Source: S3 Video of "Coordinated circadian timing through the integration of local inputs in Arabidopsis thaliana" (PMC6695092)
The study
The authors image circadian clock gene activity across whole Arabidopsis thaliana seedlings for several days, in different light conditions, genotypes and after cuts, to ask how clocks in different parts of the plant are coordinated.

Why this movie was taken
It belongs to experiments in which seedlings were cut to block signals between organs. Here the root tip was cut off (about 100-200 µm from the root cap) 2 h after transfer to constant light, and the pieces were gently separated. Wild-type (Col-0) seedlings carry GI::LUC, luciferase driven by the promoter of the core clock gene GIGANTEA; brighter means more promoter activity. They were grown 4 days in 12 h light-12 h dark cycles, then imaged on upright plates under constant red plus blue light at 22 °C. Single panel, false colour, dark purple (low) to pale yellow (high); colour bar 400-1200, presumably luminescence counts. One frame every 90 min, from 24 to 144 h after transfer. Scale bar 0.5 mm. No clock is printed and organs are not labelled; the identity of the separate bright pieces near the edges is not stated.

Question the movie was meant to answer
How does GI::LUC luminescence vary over time and position along a seedling after its root tip is removed?

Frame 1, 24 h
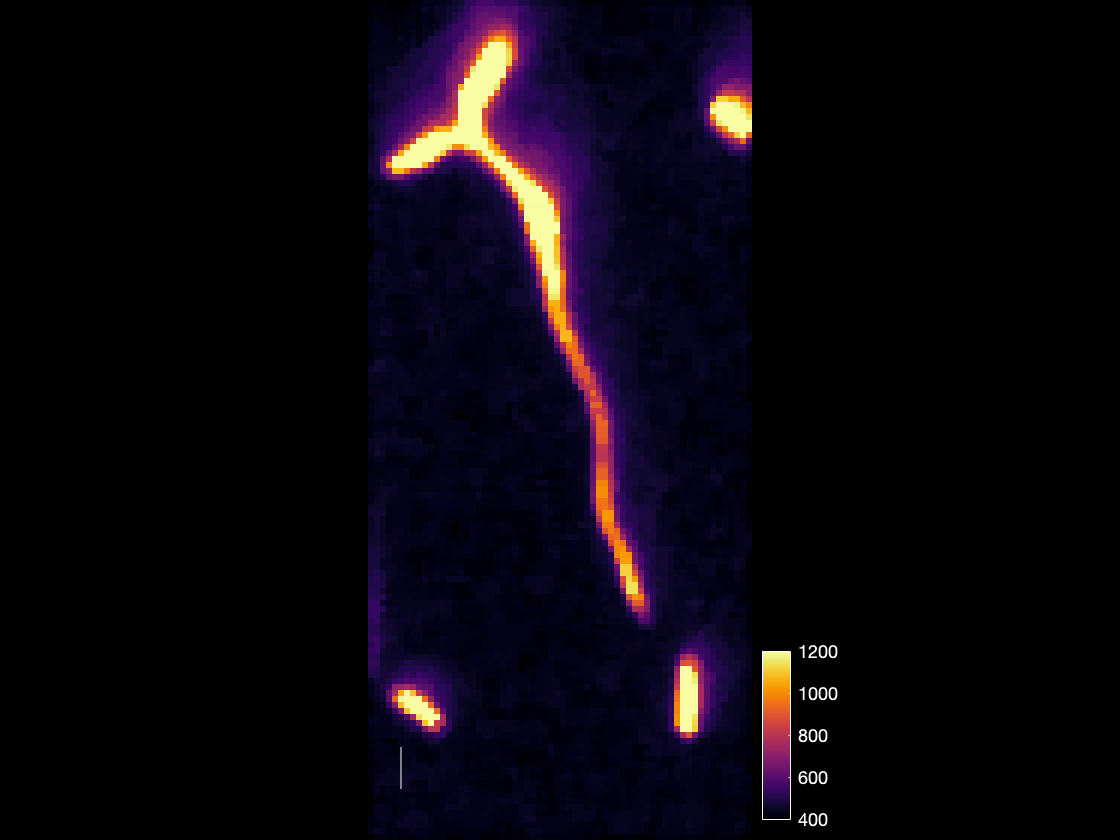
The system is a young Arabidopsis seedling whose cells each run a circadian clock, a transcriptional feedback loop that sustains roughly daily rhythms without light-dark cues. GIGANTEA belongs to this network. Its promoter normally peaks late in the day, and here it drives luciferase, so light output follows promoter activity, assuming luciferin is not limiting. Clocks in different organs can differ in phase and period, yet neighbouring cells influence one another, and sugars, hormones or mobile proteins may carry timing information over longer distances. Removing the root tip, with its meristem, asks whether the rest of the root needs it to organise its timing.

At 24 h in constant light, 22 h after the cut, the remaining seedling is alive and expressing GI::LUC throughout. The two cotyledons and the adjoining stretch, probably hypocotyl plus the top of the root, exceed the display maximum, so differences within them are hidden. Expression falls along the root to about 850-900, then rises to roughly 1,000-1,100 just behind the cut end. That rise could reflect an earlier clock phase, denser young cells or a wound response; one frame cannot separate these. The piece beyond the cut end may be the excised tip. At about 0.9 mm it is longer than the stated cut, but a living tip could have grown in 22 h, so its identity is uncertain.

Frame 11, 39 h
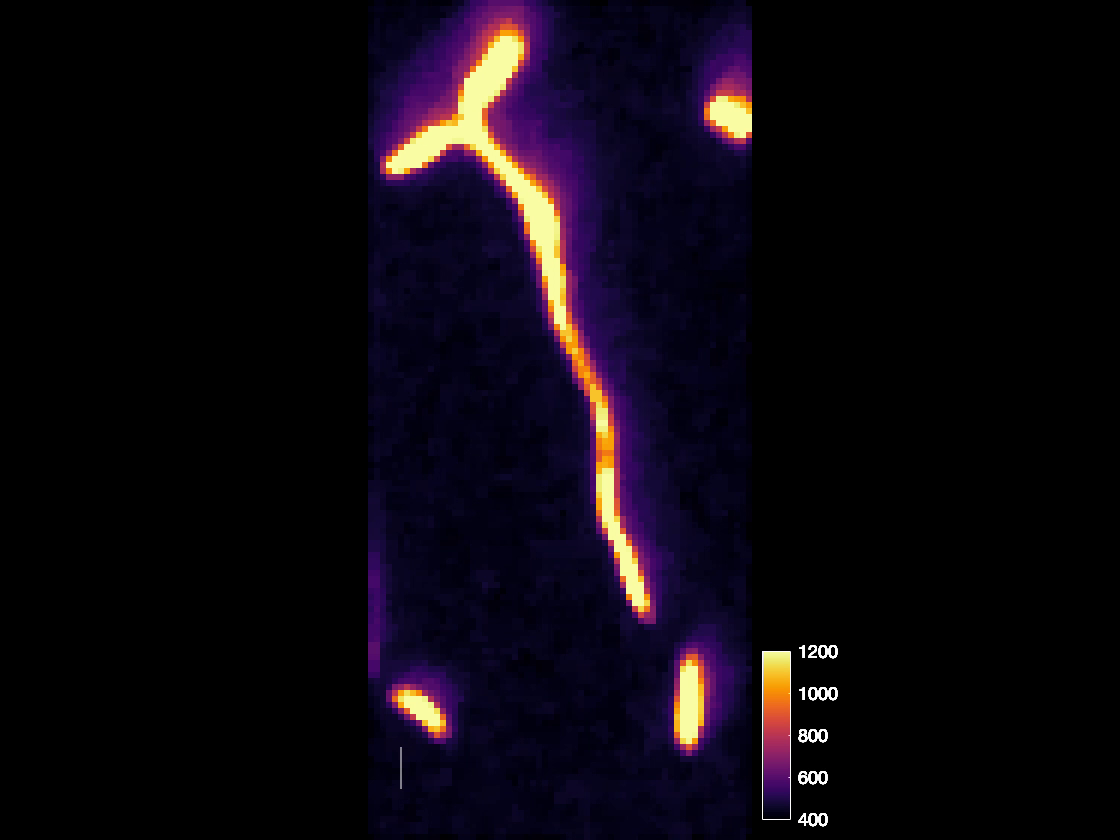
The root's clocks complete a trough and begin a new rise, and cells near the cut end turn first. GI::LUC falls along the whole visible root until about 28 h. By 32 h expression is recovering near the cut end and at the bend above it, while the upper root remains low until about 34 h. The rise then closes in from both ends: the lower root is halfway up by 33-34 h and the tissue below the hypocotyl by about 35 h, but the upper-mid root only by about 38 h. The lower root exceeds the display maximum by 36-39 h.

The lower root therefore runs 4-5 h ahead of the upper-mid root without its tip. This need not be a signal travelling upward: staggered clocks give the same wave, and local coupling between neighbours, proposed from other work, could keep it orderly. In intact seedlings, waves likewise converge from hypocotyl and root tip on the slower root between them (PMC8935279). A lingering wound effect on phase remains possible.

Earlier phase alone now explains the 24 h brightness near the cut poorly, since expression was falling everywhere; a higher local level, perhaps from denser cells, probably contributed. Saturation hides most of the shoot's phase.

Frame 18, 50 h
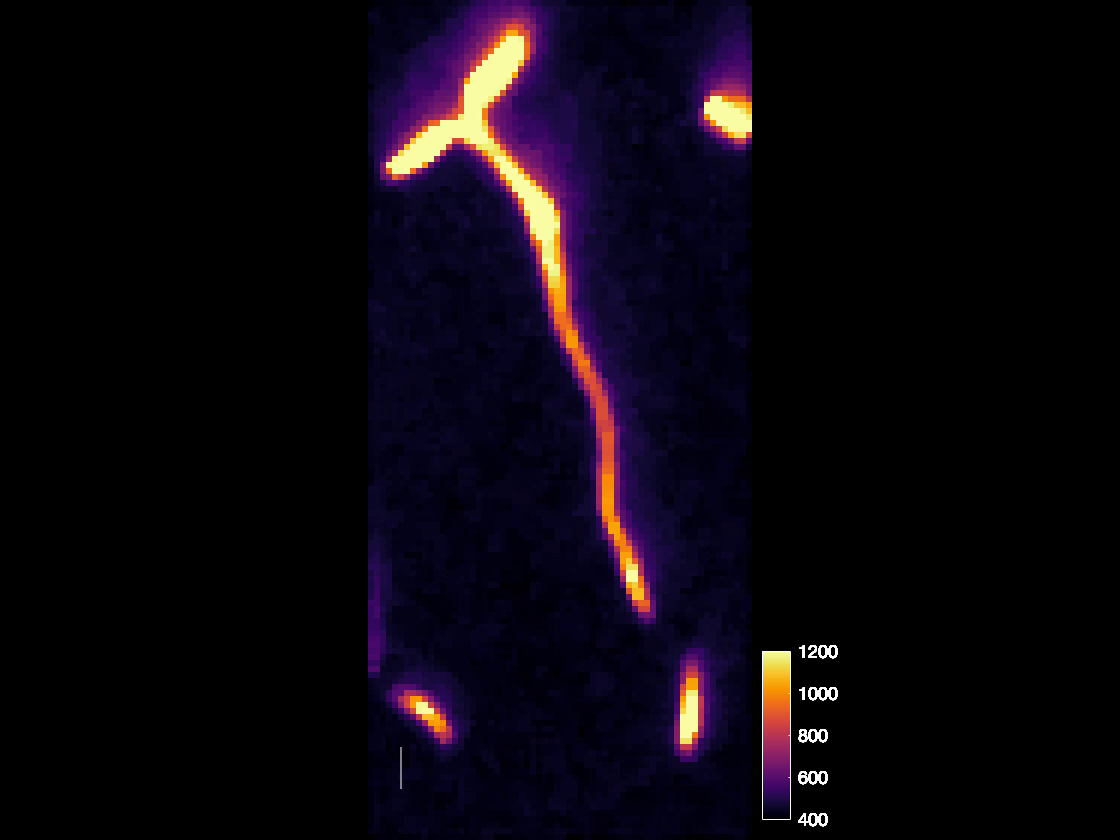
The root's clocks pass their peak and switch GI back down. Expression crests along the root at about 40-43 h, then declines until the mid root is near 850-900 by 50 h. In the network, evening repressors such as TOC1 and the evening complex, followed by CCA1 and LHY near subjective dawn, probably shut the promoter off, while luciferase turnover lets the light follow with some lag.

The stagger is much harder to see in this turn than in the rise. The lower root stays above the display maximum from about 36 to 46 h, so its hidden crest probably lies near 41 h, only an hour or two before the mid and upper root crest at 42-43.5 h. The mid root drops out of saturation first simply because its peak is lower, and the spot just behind the cut stays brightest until about 50 h, so level as well as phase shapes the pattern.

The separate piece below the cut and the one at lower left also dim. If they are detached tissue, their clocks can cycle without the shoot. The cotyledons and most of the hypocotyl remain saturated.

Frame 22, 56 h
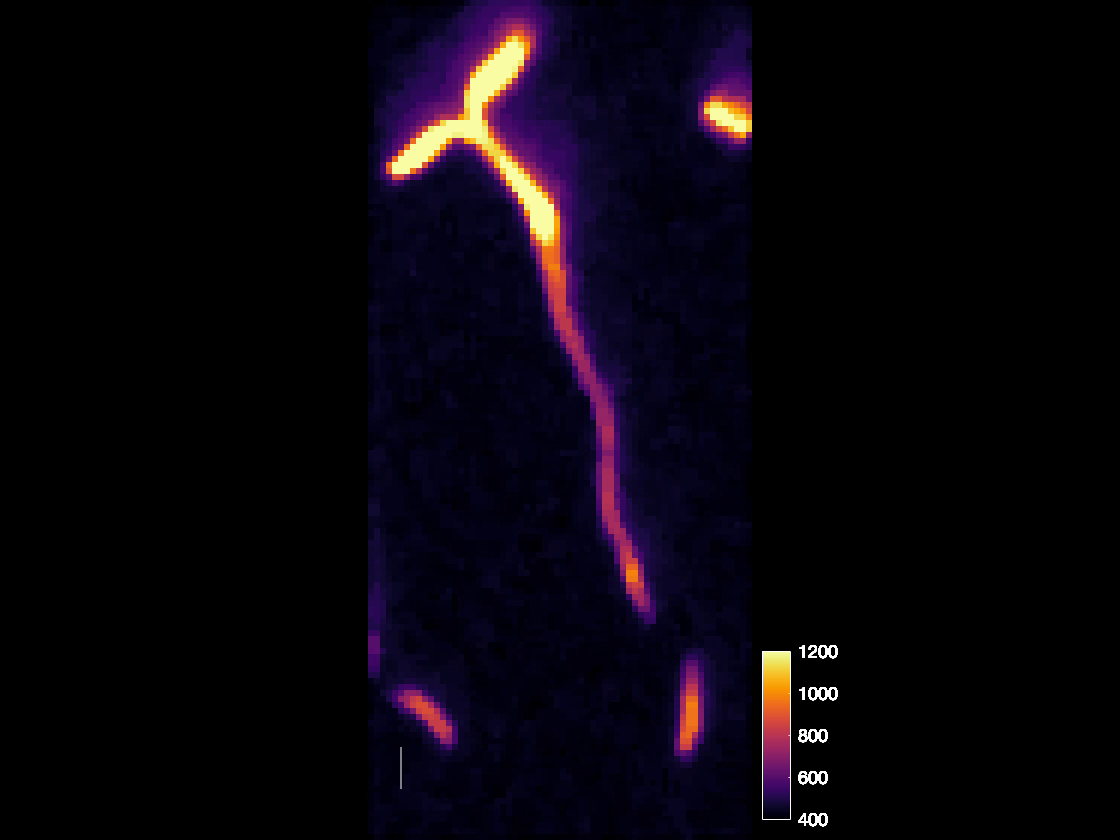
The root's clocks are still in the repressive part of the cycle, and none has visibly turned upward by 56 h. GI::LUC declines smoothly along the whole root, with the mid root reaching roughly 700-750. The stretch above the cut loses more, from about 1,000 to 750-800, which flattens the gradient between them. A gradual fall at this pace fits sustained promoter repression plus luciferase turnover, rather than abrupt loss of viability.

The bright spot behind the cut also fades, from above the display maximum to about 950-1,000, yet stays brighter than its neighbours. A persistent local difference in expression level, perhaps from denser young cells, thus seems to ride on the rhythm.

The saturated zone now ends abruptly, probably near the hypocotyl-root junction, suggesting an organ difference in level, phase or both. The pieces below the cut and at lower left keep dimming; if detached, they are cycling without shoot input.

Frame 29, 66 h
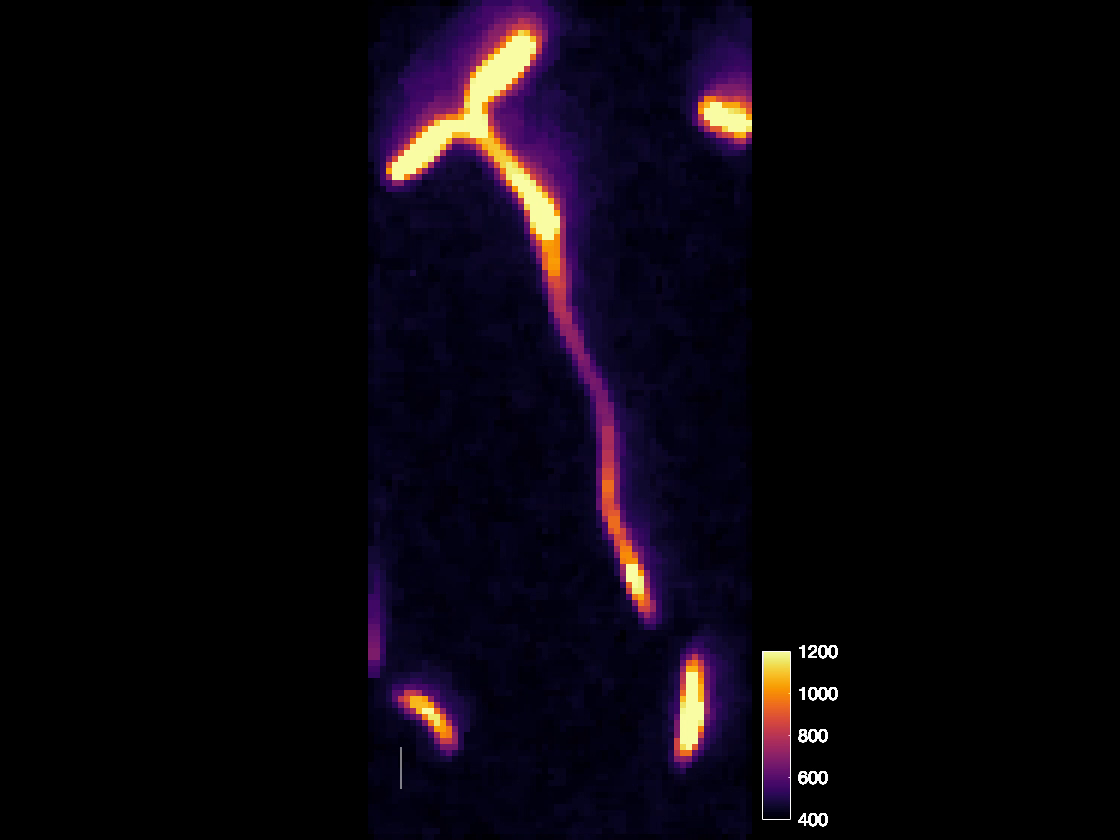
The root's clocks pass their trough and switch GI on again, in spatial order. Just behind the cut, GI::LUC bottoms out near 58 h and climbs past the display maximum by 66 h; the bend above turns at about 60 h, while the upper-mid root stays near 600-700 and barely recovers by 66 h. Tissue below the hypocotyl-root junction also turns up near 60 h, so the rise again enters the root from both ends, leaving the middle latest. Staggered clocks explain this without a travelling signal, though local coupling could smooth the gradient.

The order persists without the tip for a second cycle, so a transient wound response explains it less well. The lower root's troughs lie about 30 h apart.

The piece below the cut turns up about 3 h before the tissue behind the cut, near 55-57 h, and the lower-left one crests around 64 h. If detached, they keep cycling independently. The upper hypocotyl meanwhile dips to about 1,040 near 61-62 h and is recovering by 66 h, so it cycles too, some 3 h behind the tissue at the cut.

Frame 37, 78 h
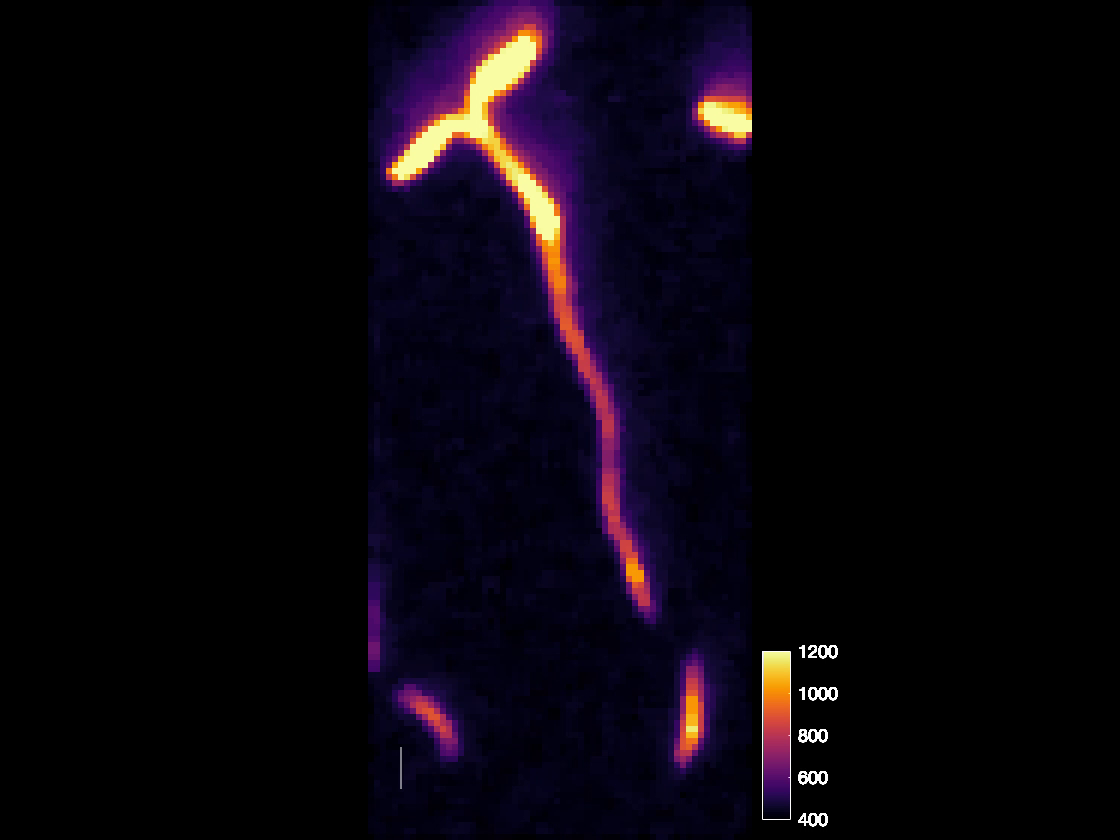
The root's clocks pass through a second full peak and switch GI off again, with the lower root leading. At the bend above the cut, GI::LUC crests near 70 h at about 1,000-1,050 and falls to 700-800 by 78 h. The upper root climbs steeply from 66 to 70 h, holds about 950-1,000 until roughly 74 h, then declines only to about 850. The gradient between them therefore reverses: the bend was brighter at 66 h and is dimmer by 78 h. Phase, not just expression level, must shape this part of the pattern, whereas the spot behind the cut stays brighter than its neighbours throughout.

The crest comes very roughly 30 h after the last and is lower. Cells drifting out of phase, weakening rhythms or luciferin depletion could each explain that.

The piece below the cut dims from about 70 h, and the lower-left piece falls throughout. If detached, they are still cycling without the shoot. The cotyledons remain saturated.

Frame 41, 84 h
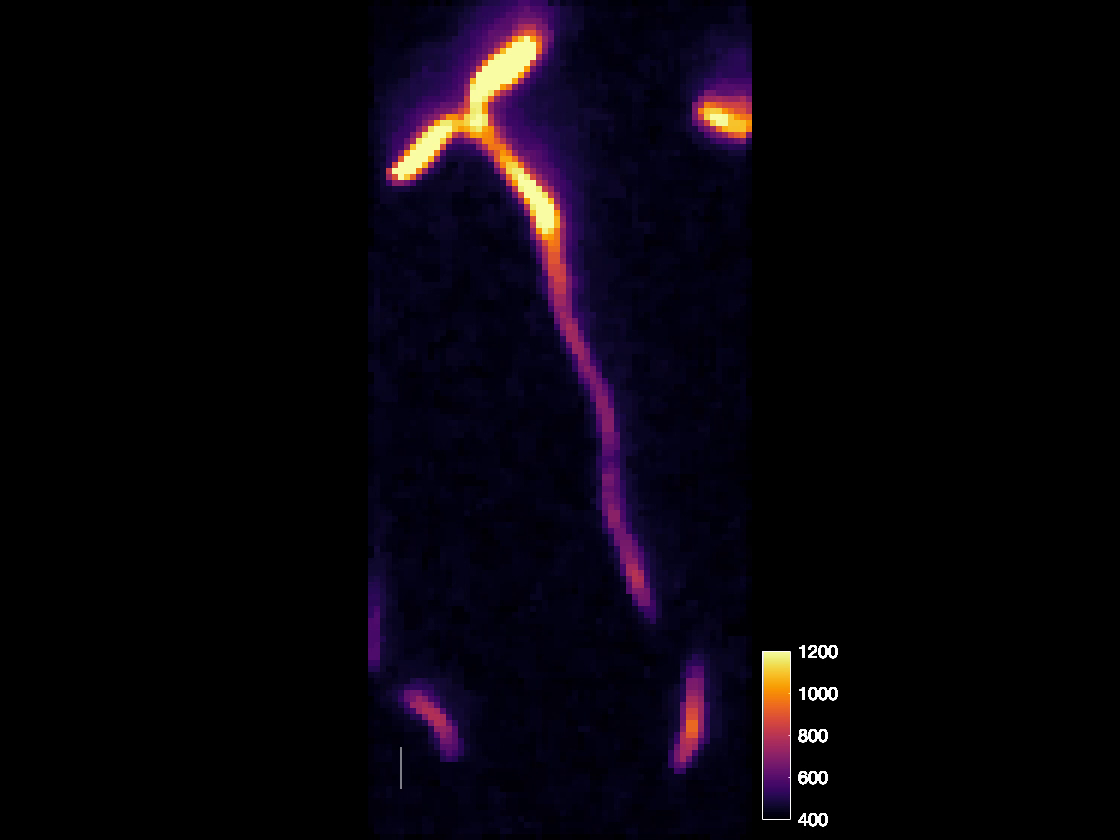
The root's clocks are deep in the repressive part of the cycle, and no stretch has visibly switched GI on again by 84 h. GI::LUC falls smoothly along the whole root: the upper root drops from about 850-900 to 700-750, the bend from about 800 to 650, and tissue just above the bend is dimmest, near 600. The spot behind the cut drops from about 1,000 to 800, keeping its local excess while cycling.

Lower-root cells last turned upward near 58 h, so this cycle already exceeds 24 h, consistent with the earlier estimate of about 30 h.

Shoot expression is now visibly declining too. The upper hypocotyl falls from about 1,120 to 1,000, the cotyledon bases slip below saturation, and the saturated part of each blade shrinks, so the blades are dimming although their level is hidden. The unidentified piece at the upper right also dims.

The piece below the cut keeps falling, and the lower-left piece falls with it, from about 820 to 745, roughly 20 h after its crest. Luciferin depletion could add to this widespread fall; recovery would argue against it as the main cause.

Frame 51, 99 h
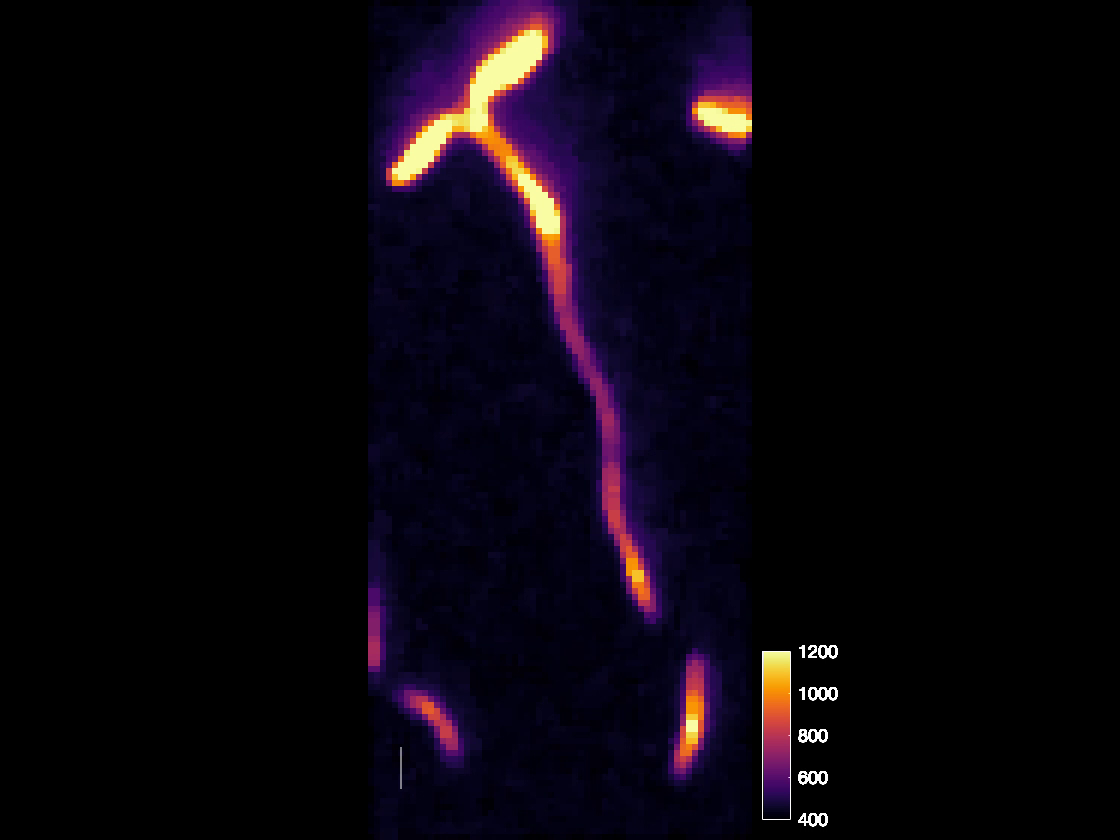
The root's clocks pass another trough and switch GI on for a third time, again starting beside the cut. GI::LUC just behind the cut bottoms out around 88-90 h and reaches about 1,050-1,100 by 99 h. The bend follows to about 800, while the upper-mid root keeps dimming until about 94 h and recovers only to around 700. Tissue below the hypocotyl-root junction also rises, so the middle is again last. The order now survives three cycles without the tip, probably through staggered clocks, perhaps aided by local coupling.

This recovery argues against luciferin depletion as the main cause of the earlier fall.

The piece below the cut is at its trough at about 84 h, crests near 93 h and is falling while the root still climbs. Its trough now leads that behind the cut by 4-5 h, against about 3 h last cycle, which hints at a slightly shorter period and fits uncoupled tissue. The lower-left piece rises in step, cresting near 93 h, though its swing is shallower than before. The cotyledons lead too: the saturated part of their blades expands from about 85 h, while the hypocotyl turns up only near 90 h.

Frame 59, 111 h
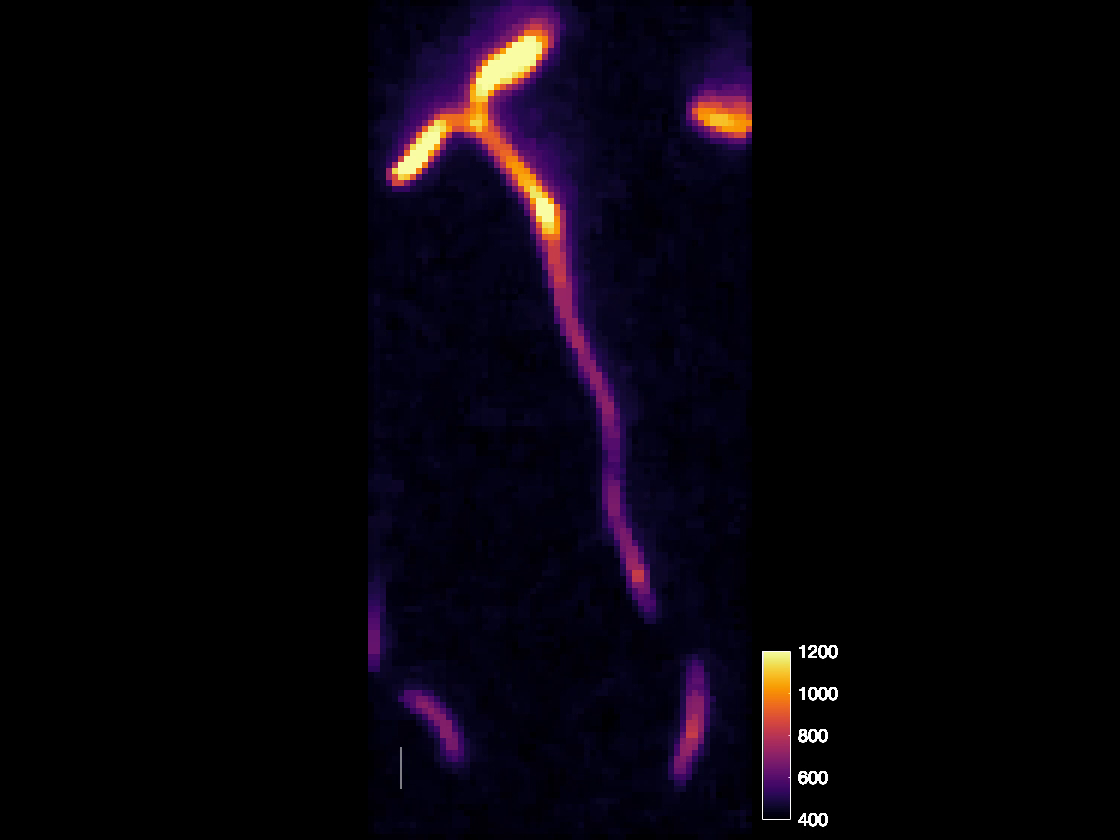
The root's clocks complete a third, weaker peak and switch GI off again, in the same order. Just behind the cut, GI::LUC crests around 99-100 h and falls to about 850 by 111 h. The bend peaks near 100 h at only 800-850 and drops to about 650, while the upper-mid root keeps rising to roughly 750-800 near 103-104 h and falls later and less, to about 700. The bend-to-upper-root gradient therefore reverses again, as it did last cycle.

The bend's crest comes about 30 h after its last, so its long cycle persists, but each crest has been lower. Cells drifting apart in phase or weakening individual rhythms could cause this; slow luciferin loss could also lower successive peaks, even though it did not cause the earlier fall.

The pieces below the cut and at lower left dim throughout, without an upturn. The hypocotyl and cotyledon bases decline mainly after 106 h, later than the lower root. The blades start earlier, their saturated part shrinking from about 102-105 h, which points to a phase difference between cotyledon and hypocotyl as well as between hypocotyl and lower root.

